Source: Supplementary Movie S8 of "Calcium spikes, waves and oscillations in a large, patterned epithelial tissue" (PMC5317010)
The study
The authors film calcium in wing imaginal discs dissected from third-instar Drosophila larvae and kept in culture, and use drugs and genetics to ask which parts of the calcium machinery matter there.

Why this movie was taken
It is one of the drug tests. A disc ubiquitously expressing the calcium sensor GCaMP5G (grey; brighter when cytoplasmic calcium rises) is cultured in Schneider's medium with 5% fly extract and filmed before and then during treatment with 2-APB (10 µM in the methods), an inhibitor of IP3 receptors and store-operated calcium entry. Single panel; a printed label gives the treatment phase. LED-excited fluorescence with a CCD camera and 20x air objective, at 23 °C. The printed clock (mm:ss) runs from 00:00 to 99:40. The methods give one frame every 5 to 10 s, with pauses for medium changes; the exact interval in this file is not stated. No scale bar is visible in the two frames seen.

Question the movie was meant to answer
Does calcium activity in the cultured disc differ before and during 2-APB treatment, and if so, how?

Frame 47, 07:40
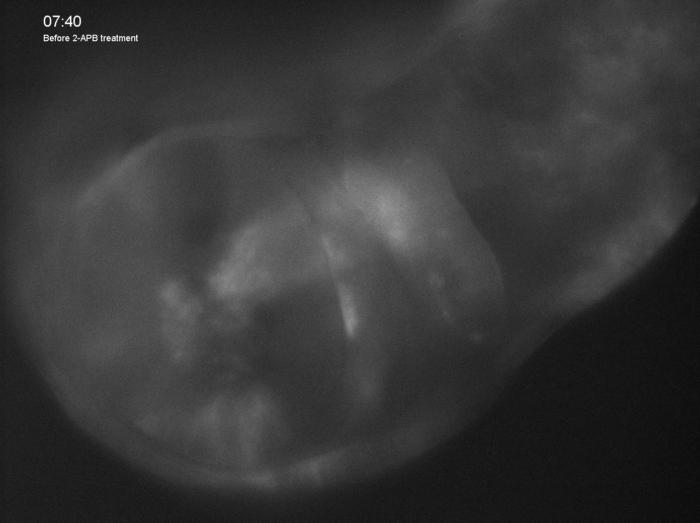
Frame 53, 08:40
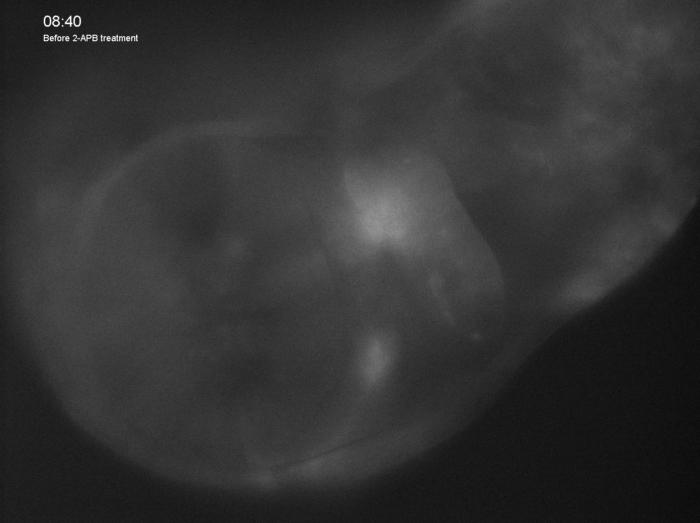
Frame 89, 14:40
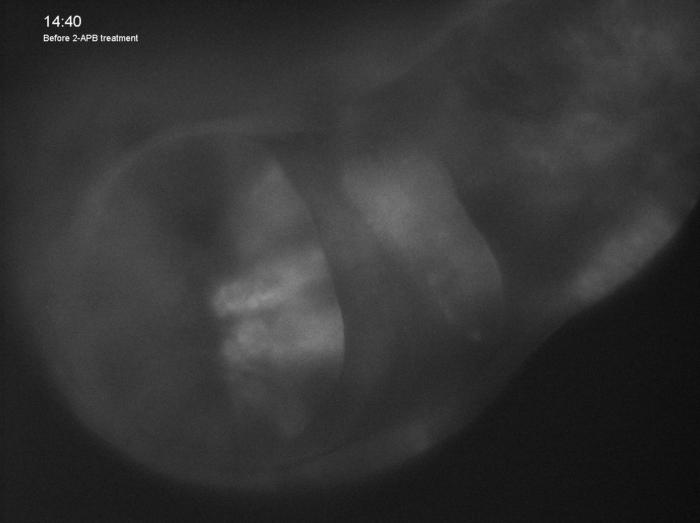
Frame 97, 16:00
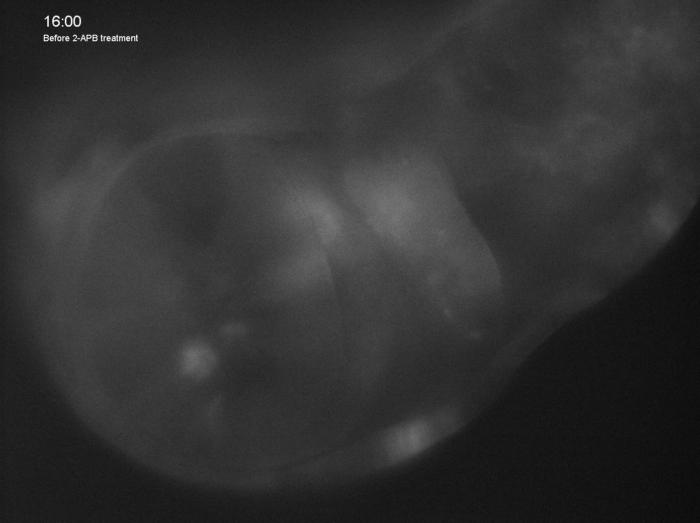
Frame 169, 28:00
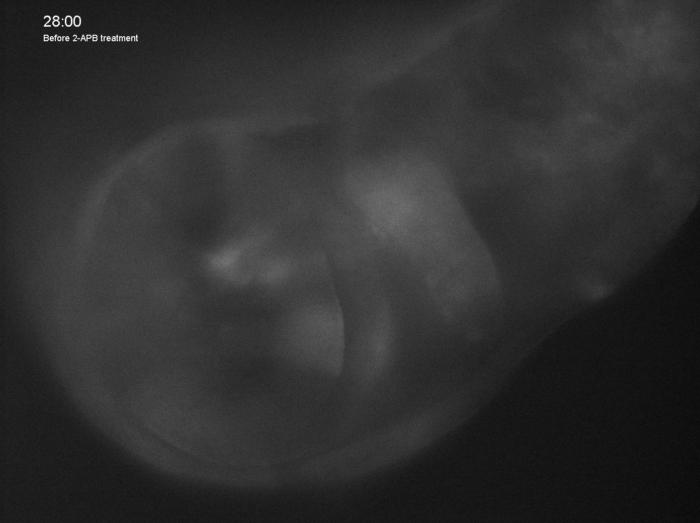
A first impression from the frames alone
Notum-margin bouts become steadily further apart while the pouch keeps firing. Seen, using times in the notes: activity by about 09:00, then peaks near 14:00, 20:30, 28:50 and 38:10, giving successive gaps of roughly 5, 6.5, 8 and 9 minutes. Pouch rests do not lengthen in the same way (about 1.5, 4 and 1.5 minutes). Inference: this region may have its own slowing oscillator, for example through falling agonist, slower store refilling or receptor desensitisation. It also bears on the drug test, because some regional rundown may precede 2-APB, although it would not predict the pouch silence.

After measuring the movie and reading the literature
Calcium waves at notum edge gradually slow down
In two cultured fly wing discs, calcium waves at one edge of the notum came further and further apart with no drug present, while most of the wing pouch did not clearly slow; but published traces from other pouches do slow, so a notum-specific clock is not shown.

The claim was that calcium bouts at the notum margin become steadily further apart before 2-APB while the pouch keeps its pace, pointing to a regional slowing oscillator. No movie tests a cause, and only two discs carry the pattern clearly.

In this disc the bouts are real. Four solitary waves start from nearly one place, with onset intervals of 6.7, 8.4 and 9.3 min, on a flat baseline and with about 1 px of movement. The reader's earliest interval fails: the origin is bright from frame 1 and fades until about 10 min, so the 09:00 event is a plateau tail. At the proximal end, where an earlier bout is resolved, intervals are 7-8 min and lengthen only late. Three rising intervals alone are weak evidence.

Movie S7b, fly extract without drug, repeats the slowing: 17 notum-edge bouts in 110 min, intervals growing from 4-5 to 9-10 min (rho 0.91-0.94; 0/5000 permutations). A recording jump at 56.75 min lies in it, and within the second half alone the trend is weak (p 0.07-0.10).

Is it the notum alone? I tested regions inside the same windows. In S7b after 58 min the pouch shows no trend (82/145 blocks lengthen), whereas notum edge (22/27), rest of notum (65/83) and hinge (67/82) lengthen. In S8 the pouch does not lengthen either (18/145 monotone). So the contrast with the pouch holds in two discs, but slowing is not confined to the margin. S10 is mixed: before 38 min its pouch speeds up; afterwards 50/71 pouch blocks and 31/38 blocks of inner notum lengthen, while the left notum edge barely does.

The source paper itself plots lengthening pouch intervals in Fig 4F'' and Fig S5B'', and the Fig 3A trace widens, matching one S8 pouch point. The text read does not comment beyond activity declining after two hours. Fig S4, the other 2-APB test, has no bearing. PMC4980486 calls the period relatively constant.

I favour uneven slowing of an extract-driven oscillator in culture (0.55) over a separate rate for the notum (0.3). Agonist loss, desensitisation and slower refill are guesses. The drug test survives: the next bout was due near 47-48 min (inference), but the margin stays flat to the end. Adding fresh extract late to a slowed disc would separate agonist loss from cell-side causes.

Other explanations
1. A region-dependent slowing rate, with the notum slowing more than the pouch (close to the reader's view), 0.3. For: same contrast in 2 discs (S8; S7b). Against: hinge and rest of notum slow too in S7b, so not margin-specific; some pouches slow; in S10 after 38 min the left notum edge hardly slows (slope 0.05 per h, 49/73) while pouch is 0.18. Pouch points get waves from several origins, which may blur a trend (inference).
2. Chance order of three intervals in S8 and an unrelated trend in S7b, 0.1. Against: 16 intervals in S7b.
3. Mere recovery from medium change or oscillation onset; overlaps with the best explanation. The paper describes onset over 30-60 min. S7b second half still lengthens but weakly at the notum edge (rho 0.73-0.77, p 0.07-0.10; 7.5 to 7.9 min).
4. Bleaching, focus or drift: <0.03.
5. Rundown as cause of silence under 2-APB: <0.05. Next bout due about 47-48 min (inference); margin flat to 99 min, high-pass maximum 1.7 versus 37.6 before.

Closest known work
Nearest, opened: PMC5317010 (source). Same: Fig 4F'' and S5B'' plot pouch intervals that lengthen in fly extract. Left as new: the notum-edge series (2 discs) and its contrast with the pouch of the same disc.
PMC4980486 (opened, passages): slow IP3R-dependent waves in discs in 5% fly extract, 'relatively constant period' 13.9 +/- 3.4 min, n=22; no lengthening in the passages read, and partly at odds with it.
PMC8601605 (opened, passages): extract dose sets the pattern, and in the model IP3 production and receptor time constants set frequency; no slowing with time in the passages read.
PMC12341962, PMC4067216: abstracts in search only, not opened; general analogues.

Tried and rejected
Artefacts (drift, focus, bleaching, repeats): rejected. Missed bouts 11-40 min: none. 09:00 as first bout at the origin: rejected. My first claim of slowing in every region of S7b: rejected for the pouch after same-window testing. Confinement to the notum margin: rejected, hinge and rest of notum lengthen in S7b. Bout shortening as a repeat: weak in S7b (rho -0.48, p 0.053). S10 before 38 min: pouch shortens (12/58 blocks lengthen), rest of notum 14/39; anterior edge rho -0.34. S9 has only 2-3 intervals: pouch 6.7, 10, 12.3 rising; notum mid 14.7, 9.3 and pouch margin 11, 10.3 falling. S7b single ROIs inside the notum are irregular. 2-APB silence as rundown: rejected. Not possible here: vehicle control, fresh-extract rescue, statistics over more discs. Searches for published slowing in wing discs found none.

